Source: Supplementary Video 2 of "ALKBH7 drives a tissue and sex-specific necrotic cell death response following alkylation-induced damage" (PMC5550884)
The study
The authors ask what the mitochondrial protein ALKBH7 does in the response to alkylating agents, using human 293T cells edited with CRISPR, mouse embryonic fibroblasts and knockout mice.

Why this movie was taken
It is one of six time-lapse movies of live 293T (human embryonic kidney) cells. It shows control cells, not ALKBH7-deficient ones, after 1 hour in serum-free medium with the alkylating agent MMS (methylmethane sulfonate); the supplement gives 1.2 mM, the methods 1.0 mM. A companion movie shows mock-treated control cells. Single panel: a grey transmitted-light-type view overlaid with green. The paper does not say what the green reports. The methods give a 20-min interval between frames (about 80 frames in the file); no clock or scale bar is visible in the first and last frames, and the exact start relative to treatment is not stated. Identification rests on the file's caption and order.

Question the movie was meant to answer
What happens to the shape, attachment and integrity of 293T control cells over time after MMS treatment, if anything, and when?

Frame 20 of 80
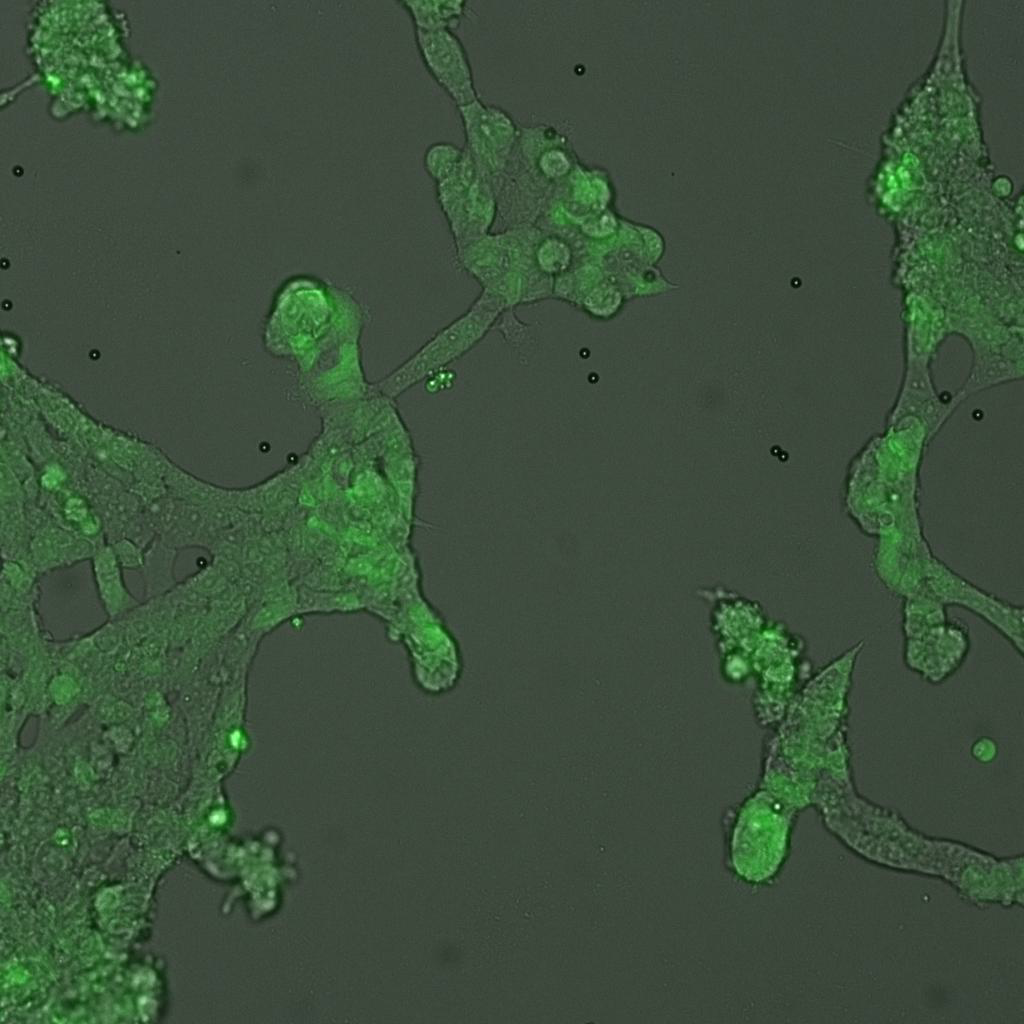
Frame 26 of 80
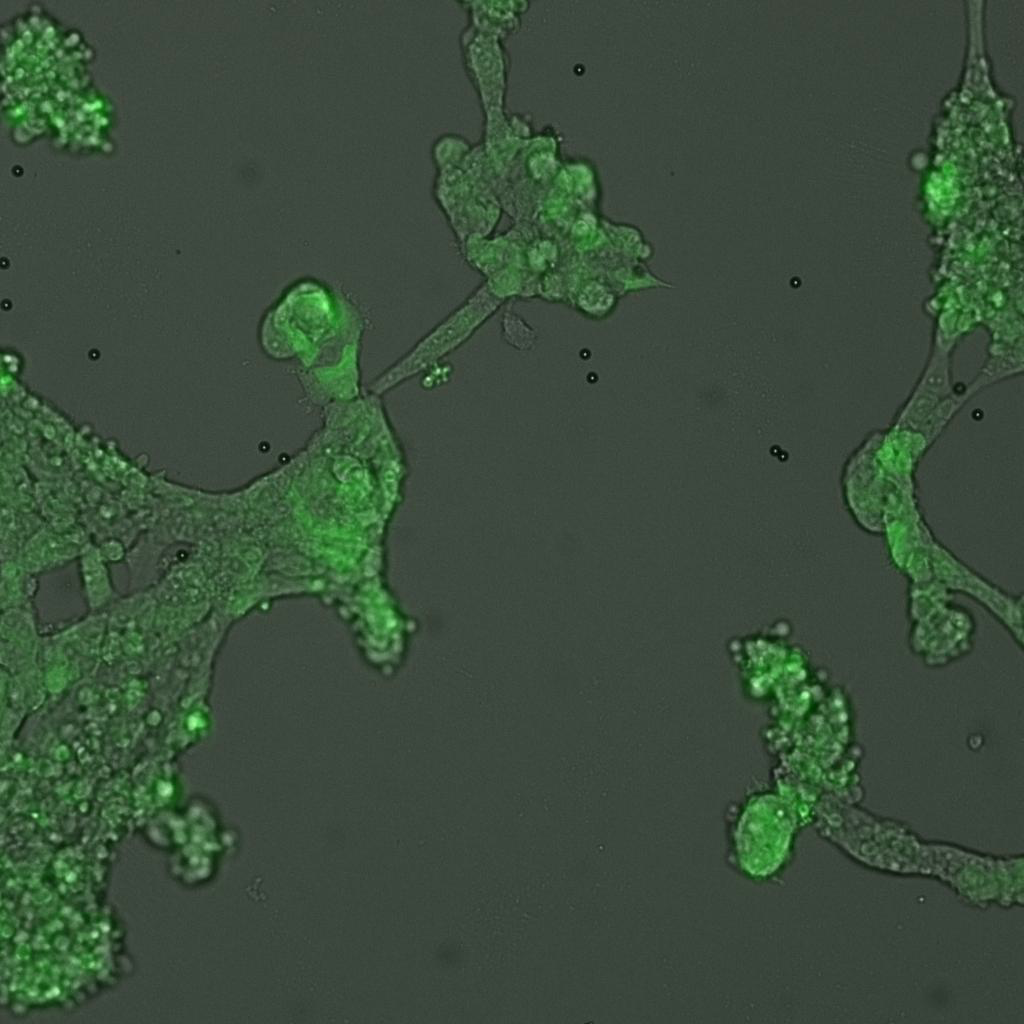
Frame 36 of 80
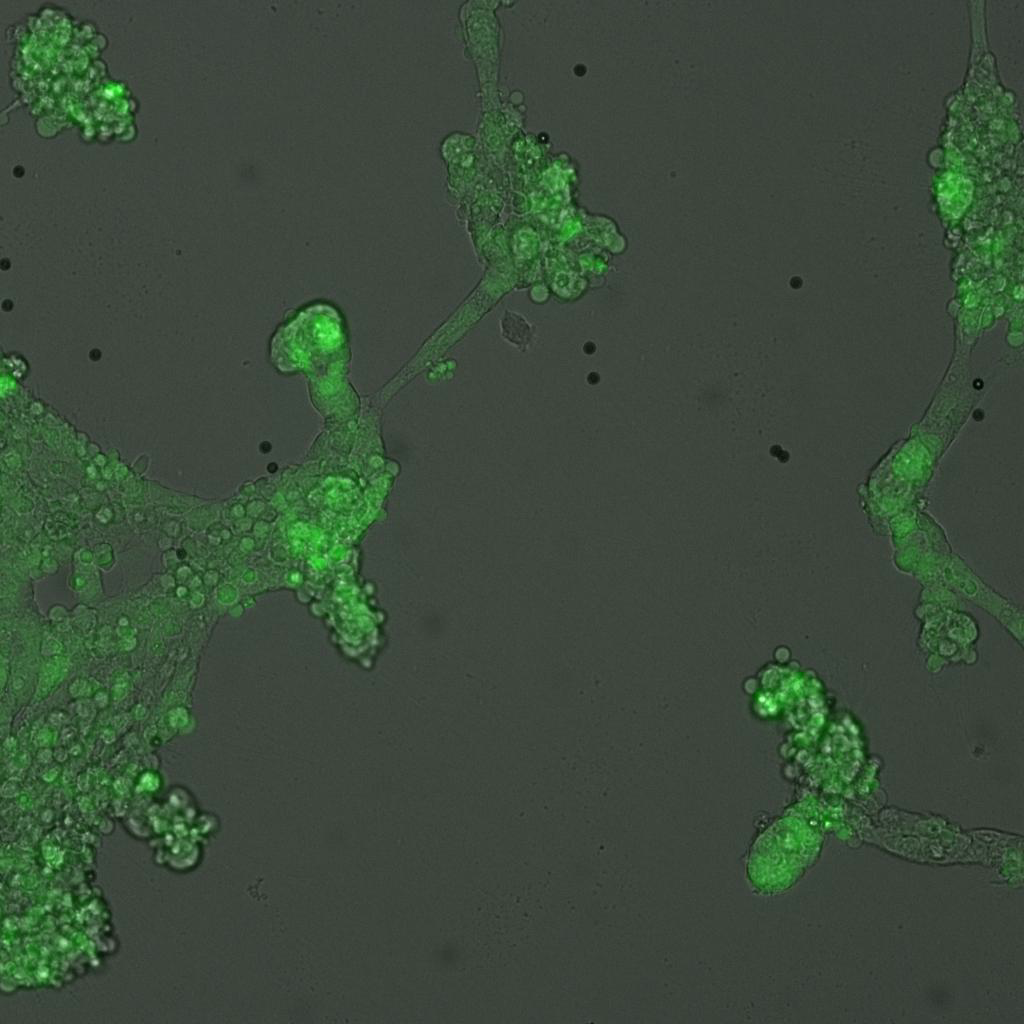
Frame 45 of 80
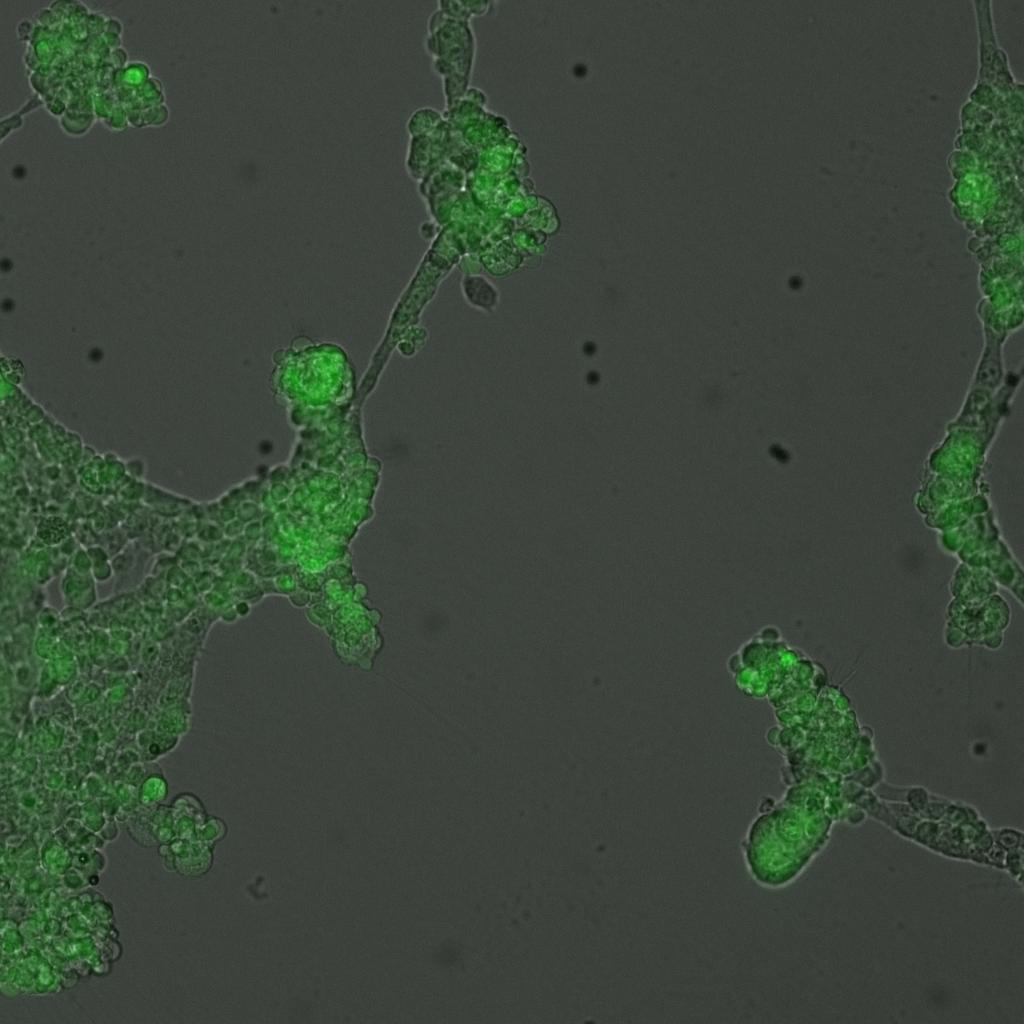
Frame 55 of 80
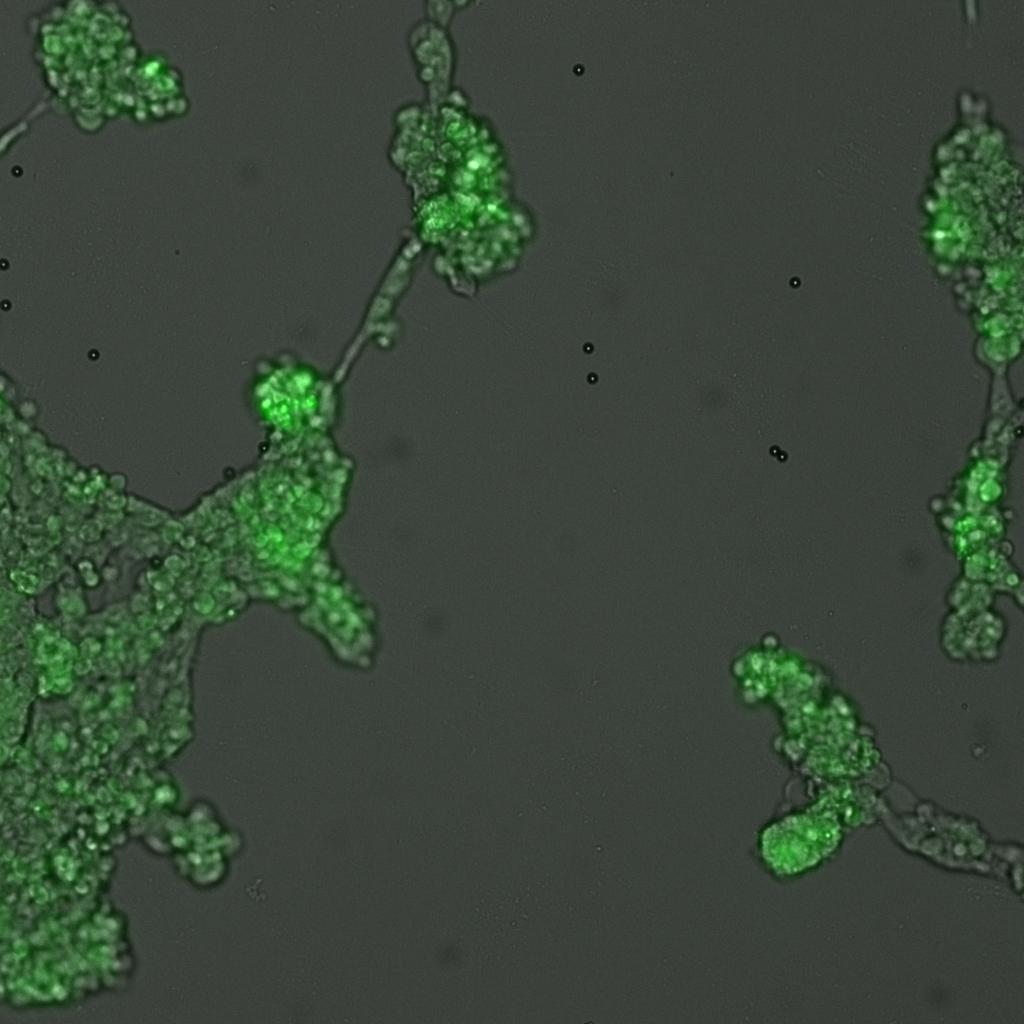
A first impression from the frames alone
Stretched bridges stay smooth for hours after neighbouring sheets have blebbed. Seen: at frames 26-36 the left and right sheets are covered in blebs, yet the straight upper bridge and much of the right-hand chain keep smooth outlines; the bridge is still fairly smooth at frame 41. Established knowledge: a bleb needs internal pressure and local release of membrane from cortex, and higher membrane tension opposes its growth. Inference: stretching may mechanically protect cells from blebbing even when they carry the same injury, so surface blebbing would under-report damage in tense cells. Thin geometry or different adhesion are alternatives.

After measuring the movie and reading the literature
Some stretched cell bridges bleb late, others early
After a DNA-damaging chemical, one taut strand of human cells stayed smooth for hours while nearby cells blistered, but of nine stretched links scored by eye in three movies only four stayed smooth that long, so stretching alone does not explain the delay.

Whether tension protects these cells cannot be tested directly: no movie has an identified injury or tension marker, thickness measurement or controlled release. What can be asked is whether stretched cells consistently bleb later. They do not.

The strand the first reader saw is real. It is smooth in sharp frames to 41. Its free-edge roughness stays at or below 0.9 px through frame 44 and reaches 1.5-1.6 px at 45-54, falling again afterwards as blebs sit inside the strand and on its other side. The same trace catches blebbing on a bridge in Supplementary Video 5, rising from about 0.6-1.2 to nearly 3 px. The comparison is looser than stated: the right sheet blebs by about 20, but the attached island only at about 30-41 and the attached neck at about 45. Most of the right-hand chain swells or blebs by 26-34, leaving only a thin upper strand smooth.

Across three MMS movies I scored nine stretched links by eye, unblinded. Four stayed smooth to about 45 or later and five blebbed or swelled earlier, including a thick bridge in Supplementary Video 5 held at both ends, at 20-22, and a long chain in Supplementary Video 3, at 17-22. Of seven round ends or domes, three stayed mostly smooth to 50 or later and four blebbed earlier. My automatic trace on round cells failed, so it does not back this up. The main bridge roughens while straight and attached, about 20-25 frames before it detaches, and one snapped strand did not promptly bleb.

The likeliest account is variable onset between cells, with little cell body in some narrow strands. This is inference, and thinness is not sufficient: three of the four narrowest strands stayed smooth, but one of a pair in Supplementary Video 5 blebbed early. Small counts leave room for a modest effect of shape or tension.

Mock and ALKBH7-deficient movies show no mass blebbing and cannot test the point. The paper uses the videos only as evidence of necrotic death, and Figure 1 shows no stills. The nearest paper opened finds that higher bilayer tension raises the pressure needed to bleb; others find tension promoting blebs or detachment. What remains new is a local description, of low interest.

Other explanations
1. Tension opposes blebbing (first reader). For: 4 of 9 stretched links late. Against: 5 of 9 earlier; 3 of 7 round ends late; main bridge roughened before release. The one usable natural release, the snapped Supp. Video 3 strand (1 event), gave no prompt blebbing: stump smooth to about 57-60, one pale bleb by about 65-70. About 15% as a contributor, about 3% as main cause.
2. Cell asynchrony alone, with no role of thinness. For: onsets run from about frame 14-16 (tip of lower-left arm) to beyond 60 in one field. About 15%; not separable from the best account without a marker.
3. Adhesion or flatness. For: flat concave sheet edges stay smooth for a time. Against: the late round cells are not flat. About 8%.
4. Focus or resolution. Sharp frames show smooth bridge and blebbed island together, but blebs below resolution on very thin strands cannot be excluded. About 5%.

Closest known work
Nearest opened: PMC5709380 (passages). Same: in a model with K562 data, higher bilayer tension raises the pressure needed to bleb. Different: no stretched, adherent or dying cells. It cites Norman et al. 2010 (membrane area homeostasis in spreading and retracting cells), closest by title; not returned by search, not read.
PMC6056535 (passages): mechanical tension promotes blebbing in abLIM1-depleted cells; opposite sign.
PMC5532237 (passages): tension aids detachment at concave edges in Dictyostelium.
PMC10778383 (not opened; abstract opening): only a subset of HT1080 cells blebs, linked to vimentin distribution.
PMC3889832 (not opened): MMS or MNNG activates PARP necrosis.
Left as new: only the description that some narrow strands stay smooth for hours beside blebbed cells in MMS necrosis.

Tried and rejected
Mask-based outline roughness followed halo and debris, discarded. Polar trace on round cells drifted to halo and neighbours; its values (main bulb 1.2-2.9 px, Supp. Video 3 end cell 1.0-3.3 px, main knob 1.1-3.2 px) rise and fall without a clear trend, so it does not independently confirm that round cells stay smooth. Post-rupture blebbing as release test: 1 event, inconclusive. ALKBH7-deficient movies: no mass blebbing, not usable. Bridge length used hand-picked end points and is not evidence of stretch. Blebs per unit surface against elongation, blinded, was not done.

